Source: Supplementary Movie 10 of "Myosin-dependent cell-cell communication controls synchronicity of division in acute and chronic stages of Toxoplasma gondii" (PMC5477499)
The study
The authors disrupt individual myosin genes in Toxoplasma and examine the growth, division and behaviour of the parasites, which multiply in groups inside a vacuole in a host cell.

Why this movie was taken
It is a FRAP (fluorescence recovery after photobleaching) experiment on tachyzoites, the fast-growing stage, of the cyst-forming type II strain ME49. Three panels, left to right: ME49 WT (unmodified for these myosins), MyoI-KO (myosin I gene disrupted) and MyoJ-KO (myosin J gene disrupted). Green is GFP expressed by the parasites. In the opening frame a red outline marks the area to be bleached (area 1) and small numbered boxes mark areas where intensity is measured. The general protocol is three images, two bleaches at full 488 nm laser power, then images every 5 or 10 s for 3-15 min. The printed clock reads 03:00 at the end, apparently min:s; the WT panel is blank by then. Playback is 2 frames per second. No scale bar is given.

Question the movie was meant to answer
After one area is bleached, how does GFP fluorescence change over time there and in the other parasites of the same vacuole, and does this differ between the three strains?

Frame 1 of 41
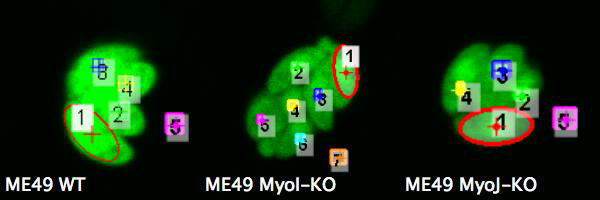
Each panel holds a single vacuole, in which Toxoplasma tachyzoites multiply inside a host cell. Each round of division builds two daughters within a mother, so the vacuole's parasites are usually clonal. In other work, sisters often stay joined at their basal poles through a residual body, giving a rosette (PMC6785269). If that junction is an open cytoplasmic bridge, GFP, presumably soluble here, should diffuse from one parasite to another.

The bleach tests this. Destroying GFP in one parasite leaves it dark if it is sealed, because new synthesis and maturation are slow over three minutes. If it is connected, it should regain signal while its sisters lose some. MyoI and MyoJ are actin-based motors, so losing either could alter how bridges form or persist, or how the basal pole closes.

For now the parasites appear unbleached: GFP fills the cell bodies in all three vacuoles, including those outlined as area 1. The WT and MyoJ-KO parasites are packed as rounded lobes and the MyoI-KO group is more elongated; both knockout vacuoles are dimmer than the WT, though one vacuole cannot establish a phenotype. Much of the WT vacuole is at saturation, which could hide modest losses. Contact alone does not show continuity, and the boxes outside the vacuoles probably measure background.

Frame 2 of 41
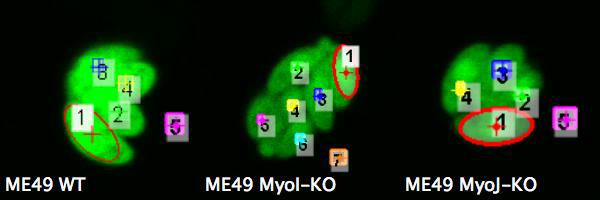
The parasites in all three vacuoles keep their GFP, and none has yet been bleached: the cells marked as area 1 remain bright, and so do their sisters. This is probably still part of the pre-bleach baseline. The parasites also hold their positions and outlines, so a later drop or rise in one cell is less likely to come from it sliding out of focus.

A steady level is what the vacuole should show whether or not its parasites are connected, because GFP diffusing both ways through an open bridge produces no net change once concentrations are equal. Only an imposed difference can reveal exchange. The baseline is not perfectly flat: the knockout parasites are about 5% dimmer than in the opening frame, target and sisters alike. A loss shared by the whole vacuole probably comes from the imaging scan acting on GFP rather than from movement between cells; in WT, near-saturated signal could conceal much of the same loss.

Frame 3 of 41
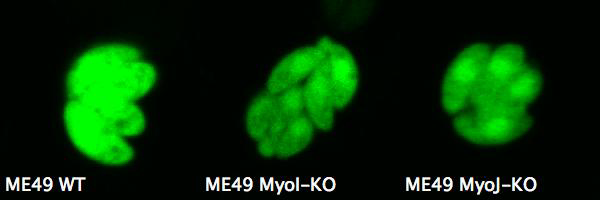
The parasites are still unbleached, and their GFP matches the opening frame almost exactly; this is very probably the opening scan shown again without the measurement marks, so it adds no new time point to the baseline. It does show how GFP is distributed inside each cell. In the MyoJ-KO parasites, and less clearly in MyoI-KO, GFP is brighter in a broad patch within the cell body. This is probably the nucleus, because free GFP is small enough to enter through nuclear pores and often concentrates there. The small dark spots in WT are probably organelles or granules that exclude GFP.

The MyoJ-KO parasites lie around a dimmer but GFP-containing centre, which could be their basal ends and residual body, or simply a parasite out of focus. Dark clefts separate several MyoI-KO cells, yet a narrow bridge outside this optical plane would be missed. Neither arrangement shows whether cytoplasm is shared; that still depends on the bleach.

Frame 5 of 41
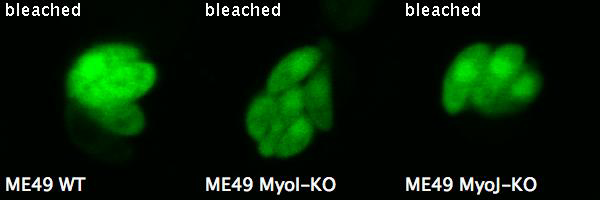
The bleach has destroyed most of the GFP in one parasite per vacuole, creating the imposed difference the test needs. The targeted cells have almost vanished in MyoI-KO and MyoJ-KO, to about 2% of their earlier level, while the WT target remains as a faint ghost at about 7%. They have probably lost fluorescence rather than left, since their sisters have not shifted to fill the space.

The losses outside the target differ. In WT, the adjoining parasite has lost about half its signal and the rest of the vacuole has fallen below saturation, revealing a brighter, probably nuclear, patch. GFP draining through open bridges into the bleached cell during the laser pulses would do this, but so could stray bleaching light. In MyoI-KO, the parasite beside the target has also lost nearly half, and the others are dimmer by roughly 6-18%, less so farther from the target. That gradient suits laser spillover, which may destroy GFP or push it into a temporary dark state, although a link limited to the nearest pair is possible. In MyoJ-KO, the sister nearest the target and the shared centre have lost a fifth or more, while the two far parasites lose only about 5%. Recovery from here should separate exchange from collateral bleaching.

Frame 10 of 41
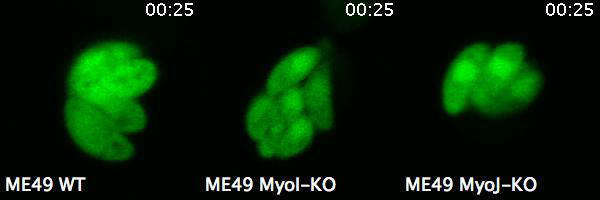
The WT parasites share cytoplasm: GFP flows from unbleached sisters into the bleached cell, which climbs from a faint ghost to about its adjoining sister's level in 25 s. The rise begins by 5 s, too soon for new GFP synthesis. The brighter sisters dim by about a tenth between 5 and 25 s as it fills, while the adjoining one stays level. The target's middle lags, then evens out by about 15-20 s, probably because GFP reaches the cytoplasm first and then enters the nucleus. The upper sisters remain brighter, so narrow junctions probably limit exchange more than diffusion within each cell.

The MyoI-KO target stays almost dark, under 4% of its earlier level, as expected if it is effectively sealed off. Its sisters brighten by about a tenth in the first 5 s and then hold steady. Because this happens without refilling of the target and in distant cells too, it is probably GFP returning from a light-induced dark state, a known effect in FRAP (PMC4169462); in WT it could explain only a small part of the target's rise. The dimmed neighbour then stays at two-thirds of its earlier level, favouring laser spillover over drainage. The MyoJ-KO target is also still nearly dark, arguing against large spontaneous GFP recovery. However, the sister nearest it loses its bright patch while the shared centre brightens slightly, suggesting GFP is evening out within a partly bleached cell or across a local link.

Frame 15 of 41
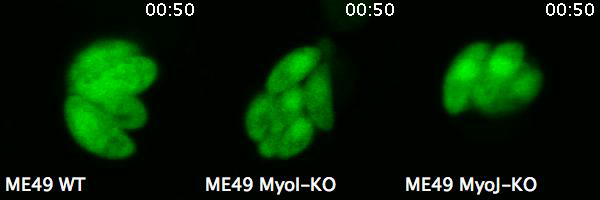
The WT parasites are still moving towards a common GFP level: from 25 to 50 s the bleached cell gains about another fifth while the upper sisters lose about 8% and even out. A broad bright patch appears in the target's middle by about 35-40 s and strengthens by 50 s. This is probably the nucleus, first to lag and now regaining the GFP enrichment seen in unbleached parasites, as GFP arriving through the cytoplasm enters by nuclear pores. The upper sisters are the main donors, since the adjoining one barely changes. Their GFP could reach the target through a shared junction such as the residual body, or pass through the adjoining cell without building up there. The refilled cell outshines its adjoining sister, but it was the brighter of the two before the bleach as well, so this says little about the route.

The MyoI-KO and MyoJ-KO targets remain nearly dark, and the MyoI-KO sisters hold their levels, including the dimmed neighbour. In MyoJ-KO, the partly bleached sister and shared centre have nearly matched, while the two brightest parasites keep most of their GFP. Any exchange therefore appears local, though focus and nuclear enrichment also affect these levels.

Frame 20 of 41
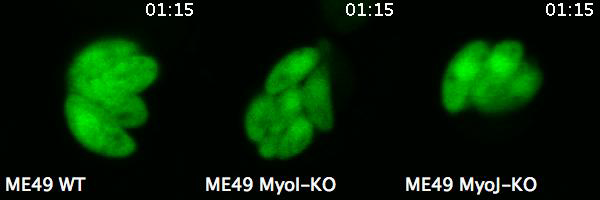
The WT vacuole is nearing equilibrium: GFP flow between its parasites has slowed as the differences driving it have shrunk. Most of the bleached cell's recovery came in the first 25 s. From 50 to 75 s it gains only about 6%, keeping the broad bright patch that is probably its nucleus, while the upper sisters lose only about 2%. The adjoining sister does not gain; it stays level or dips by a few per cent, so it is neither a late-filling cell nor a large donor at this stage. The rapid rise followed by a plateau is what diffusion through open junctions predicts; new GFP synthesis would not be expected to level off this way.

The MyoI-KO and MyoJ-KO targets are still nearly dark, at about 4% and 3% of their earlier levels, and their sisters show no sustained loss. In MyoJ-KO, the two brightest parasites keep their strong patches while the dimmer centre holds steady beside them, so the earlier local evening-out has largely stopped. Any remaining link to these targets must pass far less GFP than the WT junctions, although each strain is represented by only one vacuole.

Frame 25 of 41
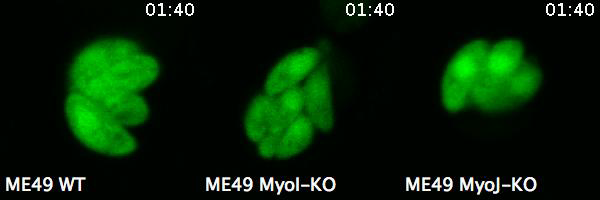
The WT vacuole has reached a plateau. From 75 to 100 s the bleached parasite holds its regained GFP and its bright, probably nuclear patch. The target and its sisters dip together by only a few per cent, which suits a slight focus or imaging loss rather than donation. GFP is probably still crossing the junctions in both directions, but with the differences nearly gone these flows cancel, so the plateau does not mean the bridges have closed. The adjoining sister stays dimmer without catching up. It was dimmer than the target before the bleach too, so its lower signal more likely reflects how much of it lies in focus than unfinished exchange. Organelles that exclude GFP still appear as dark spots, and one in the refilled cell shifts in and out of sharpness.

The MyoI-KO and MyoJ-KO targets remain nearly dark at four times the 25 s that brought most of the WT recovery. Their haze has risen by only about one per cent of the original signal since 25 s. Even a link several times slower than the WT junctions should have given clear refilling by now, so effective isolation becomes more likely, in these two vacuoles at least.

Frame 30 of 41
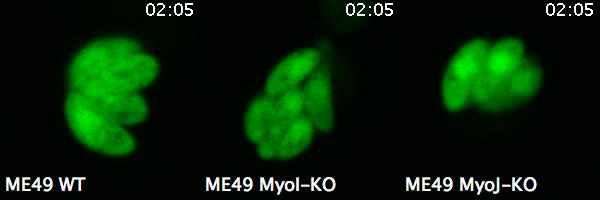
The system did not visibly change between 100 and 125 s. The refilled WT parasite keeps its GFP and its brighter, probably nuclear, patch without overshooting or fading. That patch persists after flow between cells has levelled off, so it probably reflects how GFP partitions between nucleus and cytoplasm rather than GFP still arriving. Dark organelles in the WT cells sharpen and blur from scan to scan, consistent with small movements through the focal plane.

The MyoI-KO and MyoJ-KO targets are still nearly dark. Since 5 s their unbleached sisters have changed by only about 2% under the repeated scans, against a loss of about a quarter in the WT sisters. Imaging itself therefore destroys little GFP at this pace, which supports reading the WT dimming as donation to the bleached cell. In MyoJ-KO, the two brightest parasites keep their patches beside the dimmer centre, but nuclear enrichment and focus could maintain that contrast even if cytoplasm were shared; the lasting darkness of the target is the better evidence of isolation. Laser damage sealing a link in the knockouts cannot be excluded, but the WT junctions stayed open after the same kind of bleach.

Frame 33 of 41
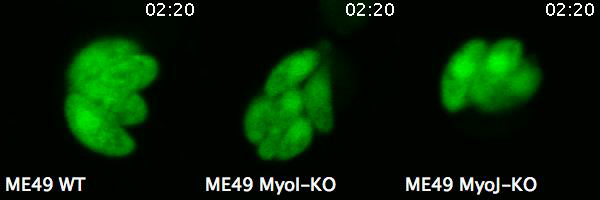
The parasites did not visibly change how they share GFP between 125 and 140 s. The refilled WT cell stays at its plateau, with its probably nuclear patch still brighter than the surrounding cytoplasm, and its sisters show no further net loss. The dark organelle near its tip fades from view in the last scan, probably because it moved slightly out of the focal plane.

The MyoI-KO and MyoJ-KO targets remain nearly dark beside their still-bright sisters, at roughly 5% and 3% of their earlier levels, whereas the WT target regained more than half. The faint MyoI-KO haze is strongest where the target's probable nucleus lay before the bleach, so at least part of it is GFP inside that cell rather than light scattered from its neighbours. It has crept up slowly since the bleach, so the cell is not perfectly dark, but its gain is a small fraction of the WT refilling. The MyoJ-KO parasites shift and blur slightly, and their two bright patches persist.

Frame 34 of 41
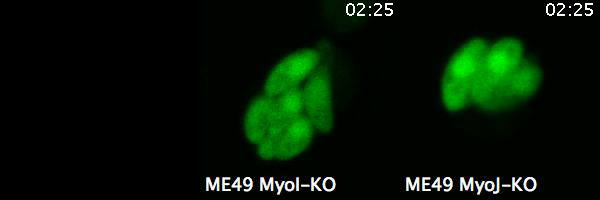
The WT parasites have not lost their GFP: their recording ends after 140 s, since the strain label and clock vanish along with the cells. Little is lost for the comparison, because the bleached WT parasite had already refilled and stayed level with its sisters for about a minute. What happens to that shared pool later is not shown.

The knockout vacuoles continue, and both targets are still nearly dark at 145 s, with no dimming of their sisters that would suggest a large donation of GFP. The MyoJ-KO parasites look essentially as in the previous scan, with their bright, probably nuclear patches unchanged. From here the movie can only test for very slow leakage in the knockouts. So far it supports MyoI and MyoJ each being needed for open cytoplasmic connection between sisters, though with one vacuole per strain it cannot show whether the links never formed, broke, or closed.

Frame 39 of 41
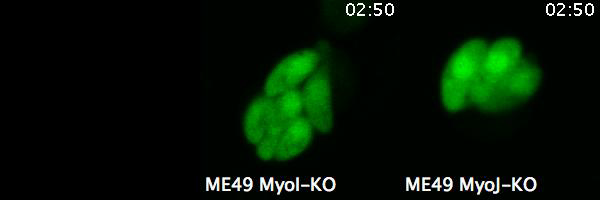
The knockout parasites show no sign of rapid GFP sharing between 145 and 170 s. Both bleached cells remain nearly dark, and their sisters do not visibly dim. A faint haze in the MyoI-KO target barely changes over these 25 s, but it has crept from about 3% of the original signal at 5 s to between 5 and 6% now; the MyoJ-KO haze has risen less, from about 2% to just over 3%. By now the targets have had almost seven times the 25 s in which WT made most of its recovery, so any remaining link must pass very little GFP. The creep could be a trickle through a narrow link, GFP maturing inside the target, or bleached molecules slowly returning from a dark state, and the movie cannot tell these apart.

In MyoJ-KO, the dimmer centre intermittently resolves into a rounded, slightly brighter patch, clearest at 160 and 170 s. It comes and goes without a net rise, so it is more likely a structure crossing the focal plane than GFP arriving. The patch resembles the probable nuclei of its sisters, so the shared centre may include a separate, partly out-of-focus parasite, and the early evening-out there is weak evidence for a local bridge.

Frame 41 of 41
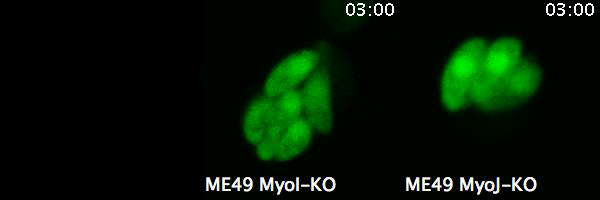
The MyoI-KO and MyoJ-KO parasites end the recording with their bleached cells still nearly dark at 180 s, at about 5% and 3% of their original signal. The sisters keep their GFP, and small changes in sharpness around the MyoJ-KO centre come and go without any build-up of signal. A large GFP difference has therefore lasted three minutes across cells packed into one vacuole, whereas the WT parasites removed over half of theirs in about 25 s and most of it by about 50 s.

The simplest reading is that WT sisters share cytoplasm through open junctions and that the tested knockout cells are almost cut off from it. In other work, MyoI localises to the residual body and mediates communication between sisters, while MyoJ governs constriction of the basal pole and also takes part in establishing the connection (PMC6372287), so one may help maintain the links and the other shape the basal end they pass through. Sharing cytoplasm could help sisters divide in step, but no division is seen here. Only one cell per vacuole was tested, so links among the unbleached knockout sisters remain possible.

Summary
Tachyzoites in one vacuole are usually clonal sisters, and the bleach tests whether their cytoplasm is joined. Before it, GFP filled all the parasites. At the bleach (frame 5, taken as 0 s), one target per vacuole lost most of its GFP; WT retained a faint ghost.

The WT target began refilling by 5 s, with a half-time of about 13 s, and reached about its adjoining sister's level by 25 s. The brighter sisters dimmed by about a quarter in all. Its probable nucleus lagged, then became a bright patch by 35-40 s. Gains were small after 50 s, and a plateau at roughly 60% of the original, near-saturated signal held from about 75 s until the WT recording ended after 140 s. Fast refilling, donor loss and levelling off fit diffusion through open junctions, probably at basal poles or a residual body, rather than new GFP synthesis. In another movie of this study, a WT type I vacuole with all its parasites bleached stayed dark, as expected if sisters are the source.

The MyoI-KO and MyoJ-KO targets stayed nearly dark to 180 s, creeping up only to about 5% and 3% of their original signal. Their sisters rebounded slightly in the first 5 s, probably from reversible GFP darkening, and then showed no sustained, vacuole-wide loss. These targets were therefore effectively isolated, which suggests that both motors support cytoplasmic connection.

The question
GFP recovery clearly differs between these three vacuoles. In WT, the bleached parasite refills as its brighter sisters dim (frames 5, 10 and 20), then holds its level (frame 33). In MyoI-KO and MyoJ-KO, the bleached parasite regains only a faint haze through frame 41; their distant sisters largely keep their GFP, apart from early local changes near the MyoJ-KO target.

For the strains, the answer is partial: there is one vacuole each, with one target, and near-saturated WT signal at the start. The study's type I MyoI-KO and MyoJ-KO movie shows the same near-absence of recovery, which strengthens the link to the genes. However, in another of its movies a WT ME49 target in an activated macrophage also fails to refill, so a dark target alone does not prove a motor defect. In other work, loss of actin also blocks this exchange (PMC5375643). Very slow leakage, laser damage to knockout junctions and links among unbleached knockout sisters remain possible. The movie also cannot show whether connections never formed, broke or closed.

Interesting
The WT target's middle refilled after its cytoplasm, then became brighter than it. This probably reflects GFP entering and partitioning into the nucleus; moderate confidence. A nuclear marker and separate bleaching of nucleus and cytoplasm would test it.

During the WT refill the upper sisters lost GFP while the dimmed sister adjoining the target stayed almost level. The upper sisters are therefore the main donors, but GFP could reach the target through a hub serving several parasites or pass through the adjoining cell; the movie does not separate these. Three-dimensional FRAP with a residual-body marker, or photoactivating GFP in single parasites, would map the links.

The MyoI-KO haze rose slowly, by about 1% of the original signal per minute, and was strongest where the target's nucleus probably lay. This could be a trickle through a narrow link, GFP maturation or reversible dark-state recovery; low confidence. Bleaching every parasite in a knockout vacuole would show how much arises without donors.

Near the MyoJ-KO target, one sister lost its bright patch during the first 25 s while the neighbouring centre brightened slightly. This could be evening-out within a partly bleached cell, as a half-bleached type I MyoJ-KO parasite appears to do in another movie of the study, a residual local link or a focus shift; low confidence. Bleaching each sister in turn, with membrane labelling and electron microscopy of the basal ends, would separate these.

